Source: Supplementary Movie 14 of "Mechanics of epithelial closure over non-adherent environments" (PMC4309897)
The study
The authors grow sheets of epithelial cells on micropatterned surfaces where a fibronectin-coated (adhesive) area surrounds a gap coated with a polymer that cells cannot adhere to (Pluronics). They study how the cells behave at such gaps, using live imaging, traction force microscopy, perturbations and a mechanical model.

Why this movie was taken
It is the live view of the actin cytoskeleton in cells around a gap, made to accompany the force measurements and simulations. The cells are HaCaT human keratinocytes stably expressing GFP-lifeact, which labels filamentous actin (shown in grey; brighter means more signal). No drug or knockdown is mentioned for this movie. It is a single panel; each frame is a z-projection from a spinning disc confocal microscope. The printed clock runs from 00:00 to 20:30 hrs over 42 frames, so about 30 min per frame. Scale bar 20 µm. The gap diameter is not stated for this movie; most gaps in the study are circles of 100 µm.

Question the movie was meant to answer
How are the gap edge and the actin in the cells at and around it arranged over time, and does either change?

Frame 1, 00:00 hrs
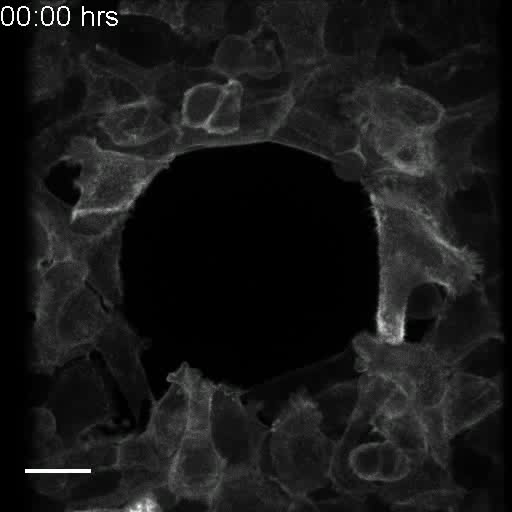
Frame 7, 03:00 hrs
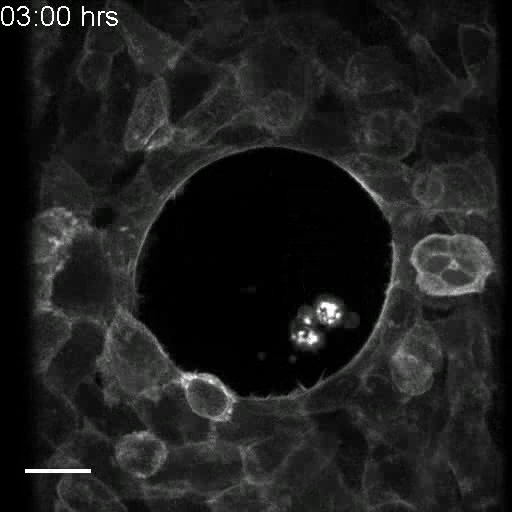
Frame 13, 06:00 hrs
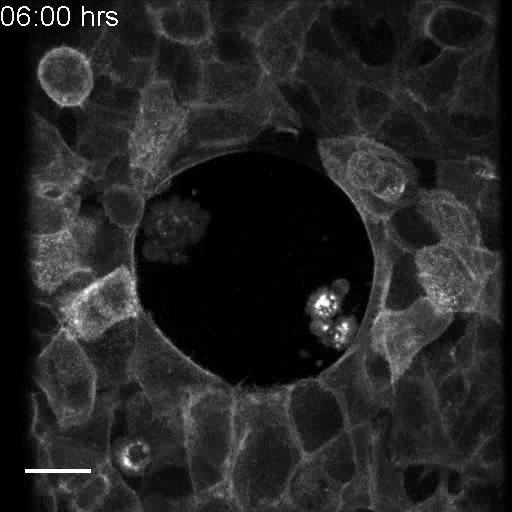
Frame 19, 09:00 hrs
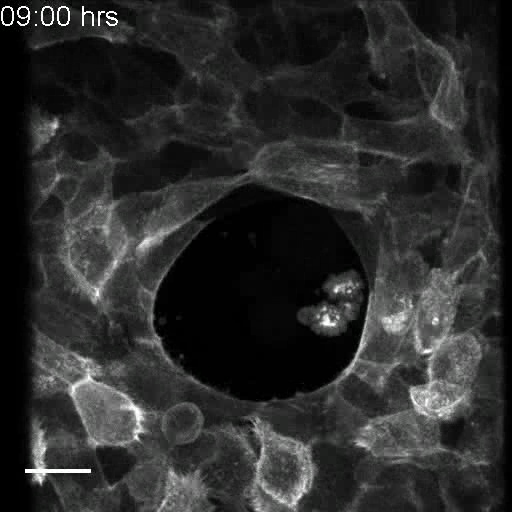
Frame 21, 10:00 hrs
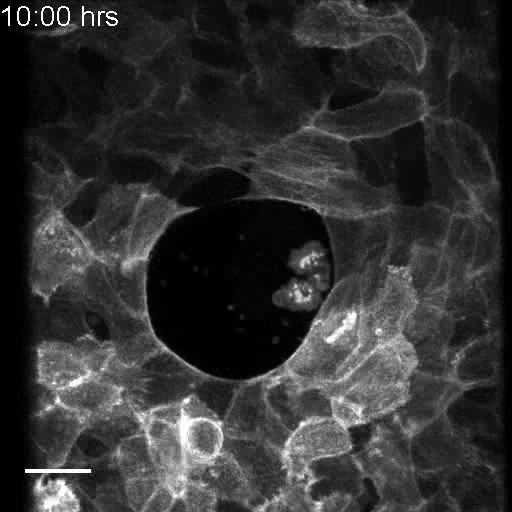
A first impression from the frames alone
The ring is completed by two edge cells crawling toward each other along the border, followed by an F-actin flare and rounding at the join. The gap first opens into a cell-free break at the lower left (00:30-01:30). At 01:30-02:00 the cells on either side send fringed, spiky fronts mainly toward each other along the border, not into the gap. At 02:30 F-actin is very strong where they met. By 03:00 a rounded cell with thick cortical actin sits there, and by 03:30 a lens-shaped cell with a smooth gap-facing line lies in that stretch. This suggests that adhesive crawling along the rim joins the ends of the cable, and that a new contact may trigger contraction. Crawling and purse-string would then be sequential steps, not alternatives. Mitosis could also explain the rounding, and cell identity over 30 min intervals is inferred.

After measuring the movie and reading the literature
Edge cells bridge a break around a gap
One large break in the cell sheet beside a non-sticky hole was filled by spreading cells and one edge cell then became bright and compact, but a later break in the same stretch healed without this and a similar bright, rounded cell appeared when no large break had just been repaired.

The trigger claim cannot be tested properly here: it needs minute-scale imaging with myosin, cadherin and DNA markers, and many breaks. The one repeat this movie offers went against it. A flare of F-actin followed 1 of 2 clear joins.

The sheet starts out incomplete. At 00:30-01:30 the gap opens at lower left into a cell-free patch reaching 23 um outside the fitted circle. By 02:00 this has shrunk to 6 um and by 02:30 to 3.6 um. The break and the fringed fronts are therefore real. But the lower cell's broadest front points left, into bare and presumably adhesive ground, and at high gain dim cells also move in. Uneven lifeact makes two bright cells look like the only actors.

At 02:30 a strong actin patch appears where the bright cells met: 62 um2 above threshold in that rim sector, against 0-3 um2 in the five earlier frames and 2 um2 at 03:30, with a flat frame median. At 03:00 there is a compact oval cell of about 186 um2, and at 03:30 a lens of about 341 um2 with a smooth gap-facing line. That these are one cell is inferred; a triangular neighbour could be the lens. Mitosis is not excluded, although the cell is smaller and less round than a mitotic-looking ball across the gap.

Over frames 1-20 the lower-left rim has three bright episodes (02:30-03:00, 04:30-06:00, 07:30), and only the first follows a large join. At 07:30 a compact bright cell appears beside a rim without an open break at 07:00, and a lens follows at 08:00. A narrow cleft is already visible at 07:30, so the order there is unresolved. The large break at 08:30 resealed by 09:00 with bright area of only 12 then 8 um2, but dim cells did it, in which a flare is harder to see. A cell behind the rim was also bright and round at 02:30. These few events do not prove independence; they remove the support for a trigger.

The paper's other movies carry no actin label; sampled phase-contrast frames show no similar break.

The paper already gives the general order, spreading with filopodia and lamellipodia and then discontinuous cables, and Fig. 1c shows a broken rim with a spiky cell. Related work links early protrusion to later cable completion and shows both modes coexisting. What remains is one live example of known spreading, and one flare whose cause is untested.

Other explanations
(1) New contact triggers contraction (first reader). For: strongest rim signal of frames 1-11, at the meeting point. Against: 1 of 2 clear joins only, flares without a large join, no myosin or cadherin marker. About 15%.
(2) Mitotic rounding. For: round, strong cortex; a mitotic-looking ball on the right (335 um2, 21.8x20.7 um at 02:00) became compartmented at 03:00. Against: the cell is smaller and oval (186 um2), still spiky at 02:30, and no sister pair is recognised at 03:30, though a separate ball (249 um2) lies up the rim. About 15%, not excluded at 30 min.
(3) Overlap of two bright cells in the z-projection. For: fringes overlap at 02:00-02:30 and label is uneven. Against: bright cortex remains round one cell at 03:00. May contribute to the 02:30 flare (35%); sole cause 10%.
(4) The lens is the triangular neighbour, not the rounded cell. About 35%; this would break the 'round then lens' sequence.
(5) Ring continuous under the fringes: no detectable ring at 00:30-01:30 at gain 6; cells with no lifeact cannot be ruled out.
These are not mutually exclusive.

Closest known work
Nearest: PMC4309897 (source, opened): same cells and assay; reports spreading with lamellipodia/filopodia on fibronectin before discontinuous, then multicellular cables, and pictures a broken rim. Left as new: only one live example of a break being filled, plus one flare of unproven meaning.
PMC7810754 (passages opened): in apoptotic extrusion, basal lamellipodia act early and help anchor cables that start discontinuous and become uniform. Same: protrusion linked to later cable completion. Differs: extrusion site.
PMC4510701 (passages opened): crawling and cables coexist at gap edges according to curvature. Differs: adhesive gap.
PMC4799373 (passages opened): edge cells migrate tangentially around a gap. Differs: fibroblasts in 3D, no purse-string.
PMC3820245 (abstract only): two temporally separate phases of cable and protrusion in Xenopus wounds.
No paper on an F-actin flare at a cable join turned up in the searches.

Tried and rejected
Saturation, repeated frames and whole-frame brightness as causes of the 02:30 flare: rejected. A detectable ring at 00:30-01:30: none at gain 6. Top-rim dark areas (07:30, 10:00) as further join tests: not used, since they hold very dim cells or arched holes. Matching break in sampled phase frames: none. My first wording that the 07:30 flare clearly preceded any break was withdrawn: a narrow cleft is visible in that frame. No tool calls remained for further tests.

